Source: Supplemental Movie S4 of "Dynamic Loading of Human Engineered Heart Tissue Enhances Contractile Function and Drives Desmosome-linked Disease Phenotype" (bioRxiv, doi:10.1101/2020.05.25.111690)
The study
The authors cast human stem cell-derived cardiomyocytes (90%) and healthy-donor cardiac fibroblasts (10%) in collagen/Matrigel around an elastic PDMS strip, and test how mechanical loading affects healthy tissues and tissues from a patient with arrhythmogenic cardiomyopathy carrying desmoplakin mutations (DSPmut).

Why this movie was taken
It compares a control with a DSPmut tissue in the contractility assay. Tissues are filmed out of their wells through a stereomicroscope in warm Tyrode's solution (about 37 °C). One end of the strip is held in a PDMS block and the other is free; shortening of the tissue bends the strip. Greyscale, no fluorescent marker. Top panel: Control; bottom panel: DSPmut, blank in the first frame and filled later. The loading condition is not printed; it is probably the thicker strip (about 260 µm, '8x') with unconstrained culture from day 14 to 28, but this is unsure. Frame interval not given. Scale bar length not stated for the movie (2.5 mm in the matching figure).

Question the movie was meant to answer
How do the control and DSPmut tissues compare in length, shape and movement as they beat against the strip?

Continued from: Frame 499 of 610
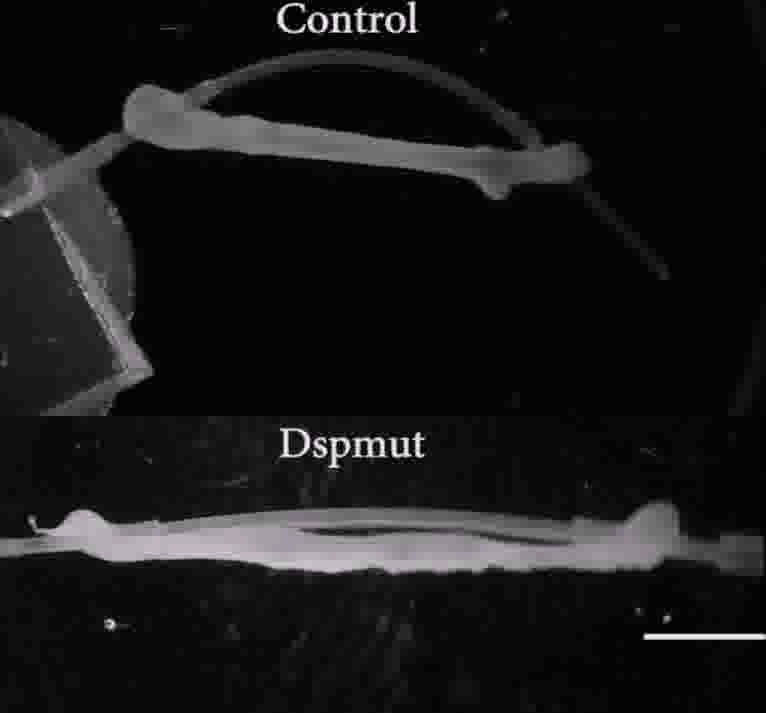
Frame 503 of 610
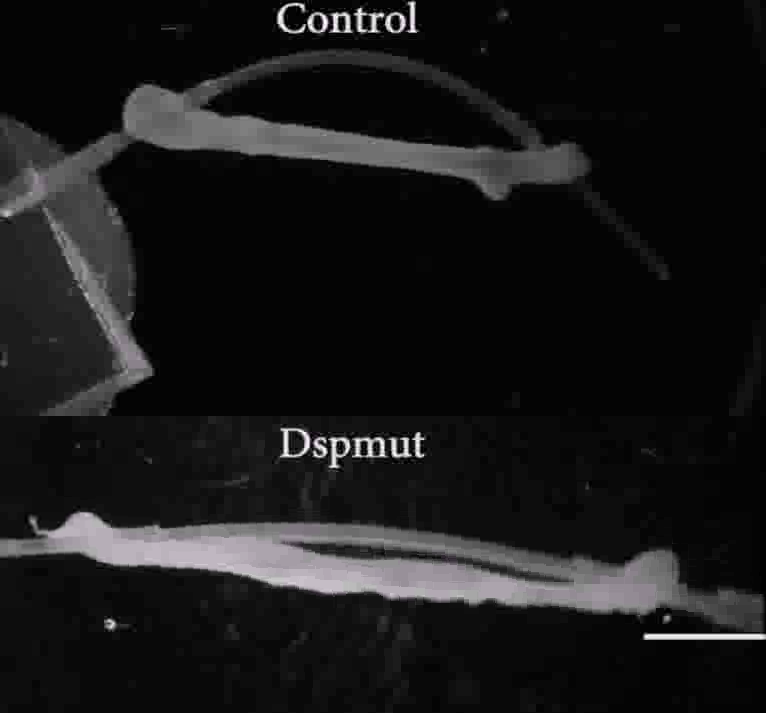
The DSPmut tissue is shown again near the top of its first twitch, with active force probably approaching a balance with the recoil of the bent strip. Its free end makes about three-fifths of this interval's swing between frames 499 and 500, then adds the rest over the next three, so the pull is slowing. It now holds the pose of frame 391; in the first showing the peak came two frames after that.

The gap between muscle and strip lengthens slightly toward the anchored end, which stays still, so the strand is pulling across most of its length and both grips hold. End-to-end length again barely changes. Because this is replayed footage, its strength gives no information about recovery of excitability or calcium release after a short interval.

The control tissue holds its diastolic length and bow.

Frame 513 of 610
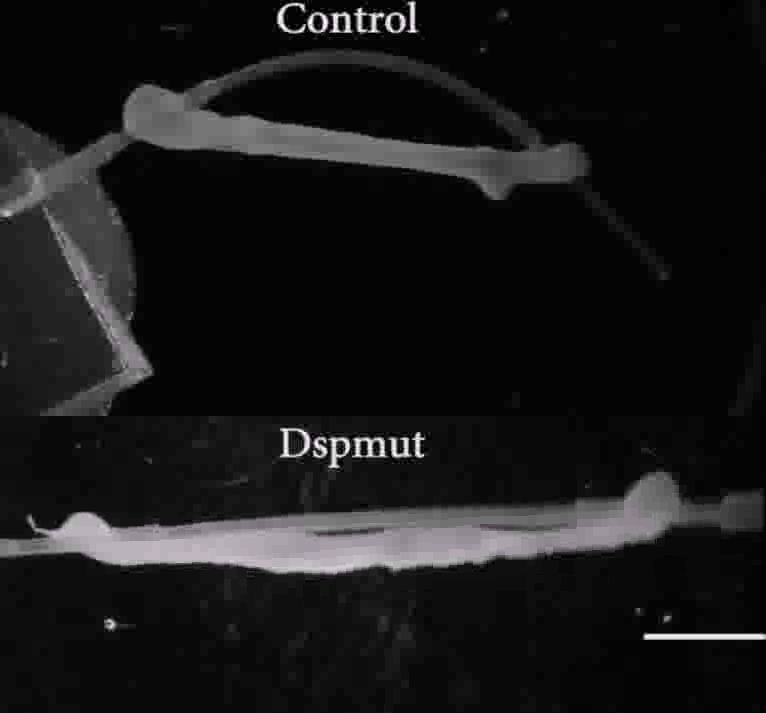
The DSPmut tissue's replayed first twitch peaks and relaxes. The free end moves slightly further until about frame 505, then swings back through 513 as the strip loses its bow. By 511 the long gap has closed to thin slits, probably as cross-bridges detach and the PDMS recoils. The free end passes its resting position around 513 still moving fast, as in the first showing, so overshoot is to be expected. Grip-to-grip length barely changes and both grips hold.

The peak lies 112 frames after the one at 393, matching the replay. Its distance of about 36 frames from the second twitch comes from the join in the footage and is not a cardiac interval, so it supports neither a skipped beat nor irregular firing. Relaxation itself shows no obvious sign of a prolonged contraction.

The control tissue remains in diastole at its usual length and bow.

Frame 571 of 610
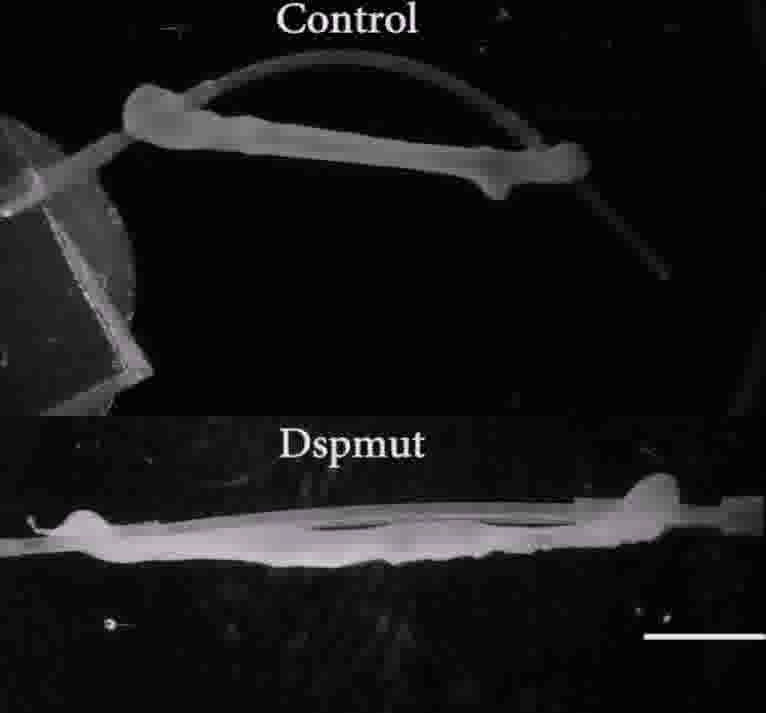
The control tissue completes a seventh displayed beat. It starts its pull around frame 520, has made most of its shortening by 523, peaks about 15% below rest near 527–529 with the strip sharply curled, re-lengthens quickly to near rest by 543, overshoots slightly and settles by about 557. The bow, length and grips return unchanged, so its junctions and matrix again bear the load elastically. This beat copies the fifth, 118 frames earlier, so the control panel is also a loop: two separate beats, 64 frames apart, are being repeated. The shorter gaps between pairs contain the join.

The DSPmut tissue finishes its replayed relaxation, overshooting near frame 517, swinging slightly to the other side of rest by about 527 and then holding still at its elongated length for some forty frames. This is the same diastole seen before its second twitch, so the long pause is its recorded beat interval and not a missed beat. At 571 the free end is just beginning to tip inward, the start of the next pull.

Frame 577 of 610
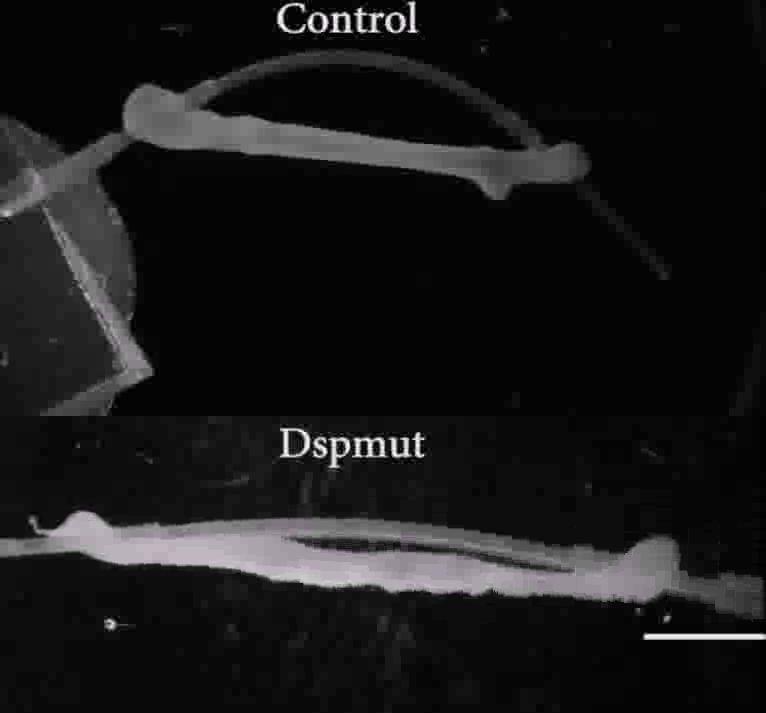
The DSPmut tissue is shown pulling again, a replay of its second twitch: the onset near frame 571 and each later step repeat the movement that began near 459, 112 frames earlier. The long-short-long spacing of 76, 36 and 76 frames therefore comes from one recorded interval and a join in the footage. It gives no evidence for missed beats or arrhythmia.

What the twitch does show still holds. The free end swings through the interval, most between 575 and 576, while the strip bows away and the slits merge into one long gap. The uneven steps, including almost no movement from 576 to 577, probably include repeated frames, so they do not reveal true contraction speed or a peak. The strand bends the strip with almost unchanged end-to-end length and intact grips, consistent with cardiomyocytes that activate together and pass force along an elongated, low-tension strand.

The control stays in diastole, holding its bow.

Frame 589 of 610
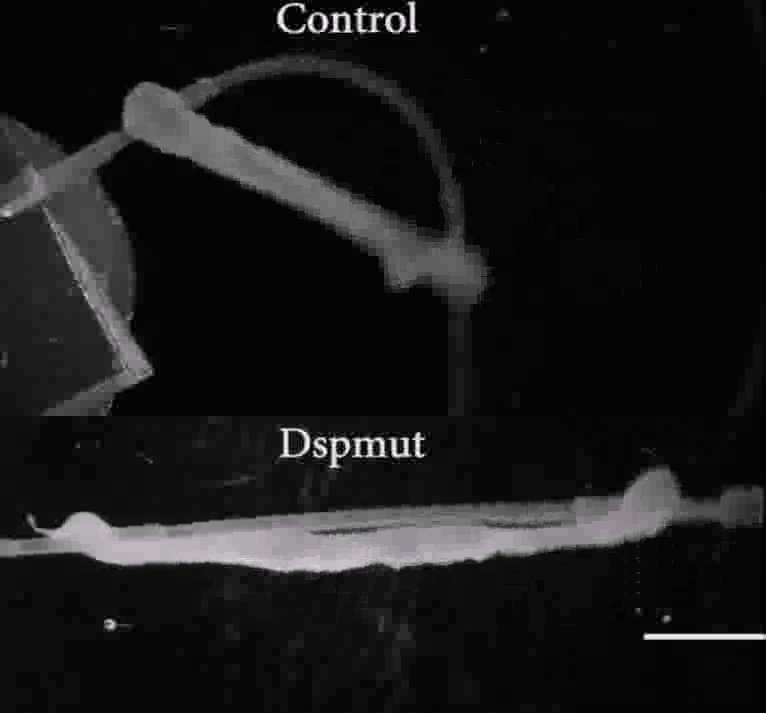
The DSPmut tissue completes its replayed second twitch: its cardiomyocytes build force until about frame 581, then release it. The free end turns back by 583 and is still moving at 589, already slightly past its resting position, as the PDMS straightens and the long gap closes into two thin slits. Grip-to-grip length barely changes and both grips hold. The displayed peak spacing of about 76, 36 and 76 frames looks close to 2:1:2, but both halves repeat with a lag of 112 frames, so the pattern belongs to the loop and favours no rhythm disturbance.

The control tissue begins its eighth displayed beat around frame 584, a repeat of the sixth. It makes most of its shortening by 587 and is 13% shorter at 589, the free end still curling inward as strip resistance rises. Its displayed onsets of 64, 48 or 54 frames likewise mix one real interval with joins, so neither tissue's regularity can be judged.

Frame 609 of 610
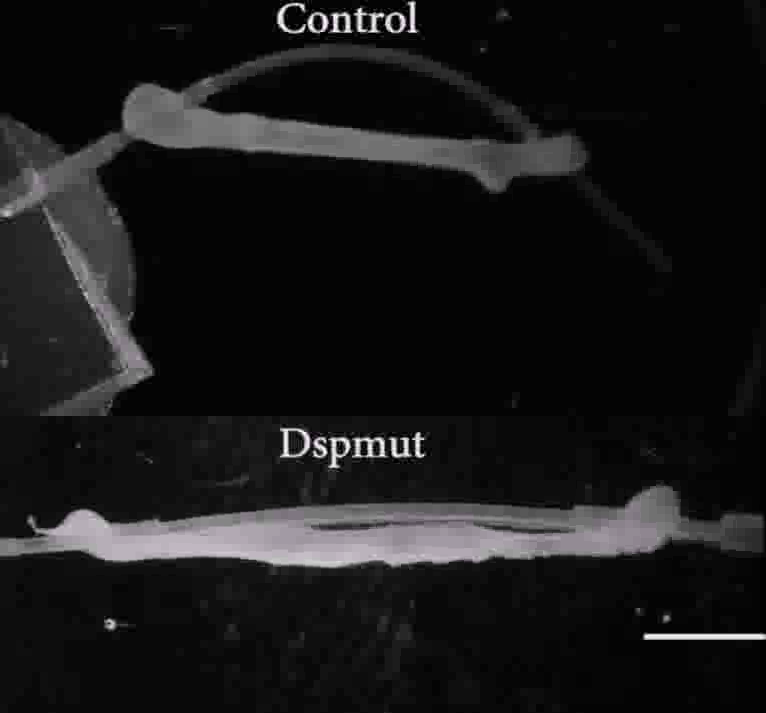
The DSPmut tissue ends the movie at the start of its first twitch, shown for a third time. Its strip first recoils past rest around frame 593 and is back near rest by 599–603. At 605 the free end steps to the pose of frames 381 and 493, and by 609 the strip begins to bow away from the muscle, with length barely changed. The mutant's record is therefore two separate twitches about 76 frames apart, and it cannot show conduction block or irregular firing.

The control tissue peaks near frames 591–593, about 15% below rest, yields slowly at first, regains nearly half of its shortening by 601, then lengthens fastest to 603 and is near rest by 609, probably as falling calcium frees cross-bridges. To the end, its cells and matrix shorten and recover against a bowed strip, while the mutant strand stays long and nearly straight at rest. Contraction persists in the mutant; what differs most visibly is resting tension and length, consistent with weakened load-bearing, though this movie cannot show when the difference arose.

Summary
Cardiomyocytes generate force by sarcomere sliding, and junctions and matrix carry it along the strand to an elastic strip that resists shortening and re-stretches the muscle. The title states the condition: stiffer 8x strip, dynamic loading. Both panels are loops. The eight displayed control beats repeat two separate beats 64 frames apart; the DSPmut panel (from frame 381) repeats two twitches about 76 frames apart, restarting at 493 and 605.

The control tissue rests as a short, taut chord across a bowed strip (frame 151). At each beat it shortens by about 15%, curls the strip, releases slowly then fast, overshoots slightly and regains the same length.

The DSPmut twitches peak near frames 393 and 469. Each swings the free end and bows the strip, but end-to-end length changes by less than 1%. The free end then overshoots (405, 481), and after the first twitch it can be followed as it rings down into a long, nearly straight rest (439). Its cells therefore still activate, pull and relax, but probably hold little diastolic tension. Neither tissue breaks, slips or visibly elongates further during filming.

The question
The movie answers partly. Shape and length differ clearly at rest: DSPmut is about a third longer at closely matched scale bars, has an uneven edge and lies along a nearly straight strip, whereas the control bows its strip strongly (both in frame 439). Both tissues contract: the control shortens visibly (409, 473), while DSPmut swings its free end with little shortening (393, 469). The control's free end also travels about two and a half times as far. Neither swing can be read directly as force without strip geometry. Another healthy 8x dynamic tissue, in Supplemental Movie S3, likewise rests on a bowed strip and shortens by about 16%, so this control is not a lone case. One mutant tissue, unknown pacing and no earlier time points mean the movie cannot show that mutant desmoplakin caused elongation, or when it arose. In other engineered heart tissues, heterozygous DSP truncations left force near normal at culture length but blunted its rise with stretch [PMC11213508].

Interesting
The uneven spacing of DSPmut beats is not physiology. Movements repeat exactly every 112 frames, so the short 36-frame gap is a join in the footage. Confidence is high. Whether the mutant is arrhythmic remains untested: examine long raw recordings of calcium or voltage, with and without pacing.

The DSPmut strand lies against its strip, leaving only slits. Lying so close gives it little leverage, so lost tension might reinforce itself, or the strand may never have lifted away. Confidence is high in the geometry, low in the history. Image the same tissues from day 14 to 28, stain desmosomes and collagen, and cut strands free to measure resting tension.

Strip recoil carries both tissues past rest, by about a fifth of the swing in DSPmut and a twentieth in the control. Weaker passive tension in the mutant could explain this, but so could its geometry or damping. The control's slow-then-fast release suggests that recoil also speeds lengthening; in rat trabeculae, faster stretch during relaxation enhances cross-bridge detachment [PMC10911597]. Confidence is moderate for recoil, low for the mutant difference. Film at high speed with calcium imaging on strips of different stiffness.

